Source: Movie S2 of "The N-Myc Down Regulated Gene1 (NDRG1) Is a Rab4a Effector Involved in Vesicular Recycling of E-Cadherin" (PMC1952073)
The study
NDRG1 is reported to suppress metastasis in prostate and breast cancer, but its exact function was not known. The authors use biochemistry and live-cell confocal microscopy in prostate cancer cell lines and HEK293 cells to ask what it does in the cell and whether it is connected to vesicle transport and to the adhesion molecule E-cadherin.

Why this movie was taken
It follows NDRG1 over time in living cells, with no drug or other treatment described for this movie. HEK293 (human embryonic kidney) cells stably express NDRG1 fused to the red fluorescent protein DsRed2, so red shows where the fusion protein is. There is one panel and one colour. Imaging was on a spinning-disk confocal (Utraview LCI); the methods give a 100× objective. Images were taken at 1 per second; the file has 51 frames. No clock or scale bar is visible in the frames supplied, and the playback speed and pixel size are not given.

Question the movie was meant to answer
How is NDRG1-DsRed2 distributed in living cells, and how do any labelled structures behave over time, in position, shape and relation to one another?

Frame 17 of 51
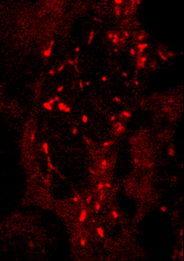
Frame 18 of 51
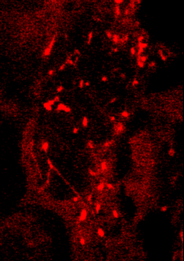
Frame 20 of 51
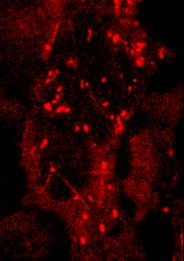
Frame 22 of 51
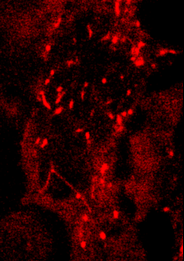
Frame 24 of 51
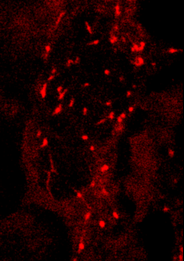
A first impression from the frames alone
Parked carrier moves in a sawtooth: slow backward creep, then abrupt jumps the other way. By eye in the close-ups, this spot creeps slowly toward the lower cell in frames 16-22 and jumps toward the upper cluster by frame 24, elongating along the jump in frame 23. It stays almost still in frames 24-32, creeps back again in frames 32-36, and makes a second jump of similar size in the same direction by frame 38. It then stays parked to the end, and from frame 48 a tail points the same way as the jumps. Drift of the whole field is unlikely, because another parked body lower in the region moves the opposite way between frames 36 and 38. The notes call the spot nearly stationary or flattened and do not connect these steps. A carrier on an elastic tether, with brief motor engagement in one direction, would behave like this. Alternatives are swapping between similar spots and motion in depth. Only two jumps are seen, so any regular rhythm is a guess.

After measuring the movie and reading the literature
One carrier jumps forward, slips back between jumps
One NDRG1-labelled carrier made three quick moves along a nearly straight line and slid slowly back after each, but other carriers show no consistent habit of this kind, so ordinary two-way transport along a track explains it at least as well as a spring-like tether.

The cause cannot be tested in this movie: there is no microtubule label, no motor inhibitor and only one frame per second. What can be tested is the movement, and it is real, for one carrier.

The NDRG1-DsRed2 carrier sits still until frame 12, runs 24 px in four seconds, and then makes two further quick moves of about 10 px, at frames 22-25 and 36-38. After 3 of 3 advances it slides slowly backward, by about 4, 5 and 2 px, within 5 to 16 degrees of exact reversal. Stretched and halfway images at frames 23 and 37, an unbroken kymograph and roughly conserved brightness show one object moving. The background stays put to 0.35 px over all frames.

Two details of the first reading fail. No two carriers are seen to meet; one runs in alone. The tail at frame 48 first appears beneath the upper cluster and extends to the spot, so it may be an arriving tubule.

The elastic-tether idea is supported by 1 of 3 creeps. The last decays and levels off, as a spring would. The second barely moves and then speeds up, the opposite; the first does not distinguish. In the nearest published case the slow phase is the motor and the fast phase the recoil. A plainer account is a carrier on one track, run fast one way and dragged slowly the other way in pauses, as known from other vesicles.

A rechecked test went against my first view that neighbours move independently. Fourteen neighbours share weak motion with the spot (mean r 0.14, above all time-shifted controls). A sliding track or local cytoplasmic movement is therefore more plausible than I first said, although the one body farther along the line followed it in only some intervals.

No rule for carriers in general follows. Among 8 automatically found pairs of same-direction runs, 4 slipped back, including this spot, and 2 slipped forward. Without this spot, pauses before or after runs show no consistent bias here or in Movies S3 and S4, though a few settings lean backward (p 0.07-0.09 uncorrected) and samples are small. Parked spots often wander as far in six seconds.

The source paper describes motile vesicles, fission, fusion and tubules; the passages and Figures 2, 5, 6, 7 and S1 contain no track or creep. This is one well-measured example of a known kind of movement, of modest interest.

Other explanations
1. Sliding track or local movement of the cytoplasm, about 22% (raised after). For: along-axis steps of 14 neighbours correlate weakly with the spot's (mean r 0.14), and none of the time-shifted controls reached that mean; the largest r, 0.51, was equalled in 7% of controls. That largest is a small body about 25 px farther along the same line, which moved back with the spot in frames 31-34 (28.9 to 25.1). Against: it moved only -0.2 px in frames 39-44 and +0.9 px in 17-22; nearest neighbour r=-0.03; r of 0.14 explains little of the motion, and small shared image jitter could contribute.

2. Elastic tether or recoil, about 18%. For: 3 of 3 creeps oppose the preceding run, and the third decays and flattens (frames 39-51: exponential AIC -31.3, linear -17.1). Against: the second accelerates (frames 25-36: quadratic AIC -21.4, exponential -6.7, linear -9.3); the first does not distinguish (exponential -10.5, linear -9.4). So 1 of 3 creeps favours simple relaxation. In the published tethered endosomes the slow phase is motor-driven and the fast phase is recoil; here fast moves of 5-6 px/s resemble the arrival run, and rest positions advance.

3. Chance in a crowded field, about 7%. For: parked spots move 3.7 px or more in 6 s in 11% of windows, and this spot was picked by eye from dozens. Against: 3 of 3 creeps within 16 degrees of reversal.

4. Spot swap, stage drift or depth motion, about 3%: disfavoured by intermediate images, roughly conserved signal and registration.

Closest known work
Nearest: PMC4674899 (opened in passages). Laser-induced tethering of nanoparticle-loaded axonal endosomes gives repeated sawtooth tracks parallel to one microtubule. Same: sawtooth on one line. Different: slow phase is dynein stalling and the jump is recoil; DiI and quantum-dot endosomes rarely did it (<6%); neurons, nanoparticles.

PMC10662051 (opened in passages): vesicles with dynein and kinesin-3 show fast runs, pauses and reversals; motors compete during pauses. Different: reconstituted; no fixed creep-back after each run in the passages read.

PMC12937800 (opened in passages): pauses of Rab6A vesicles are microtubule-bound and motor-driven. Different: diffusive pauses, not directed creep.

PMC7710357 (opened in passages): Rab6 vesicles reverse on microtubules with kinesin-1 competing with a minus-end motor.

PMC13015778 (opened): hypothesis that cargo co-migrates with moving microtubules; main evidence is nuclei in neurons. Relevant to rival 1.

Left as new: only one tracked NDRG1 carrier with three runs and three aligned slow slips. No mechanism is new.

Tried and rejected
- Field drift: rejected over all 51 frames.
- Spot swap: rejected by intermediate images and kymograph.
- General rule in this movie: one setting gave 9 of 10 pre-run and 6 of 8 post-run movements backward, including the target. Without the target, six settings gave no consistent bias; the nearest were 9 of 11 and 7 of 8 pre-run (both p 0.07) and 10 of 13 post-run (p 0.09), uncorrected, and post-run means were mostly positive. Of 20 other pauses, 3 lay within 30 degrees of reverse and 2 of forward; 3.3 expected each.
- Back-slip between two runs in the same direction: 4 of 8 at the sensitive setting including the target, 2 of 4 at the stricter; forward slips of 1.5 px or more 2 of 8 and 1 of 4. No excess demonstrable; automatic links not checked by eye.
- Both tests detect the target, but numbers are small and a modest effect could be missed.
- Movies S3, S4: no consistent bias.
- Simple exponential recoil: disfavoured for creep 2, favoured for creep 3, undecided for creep 1.
- No local shared motion: not upheld; weak shared motion was found.
- Tail as the spot's own extension: not supported.

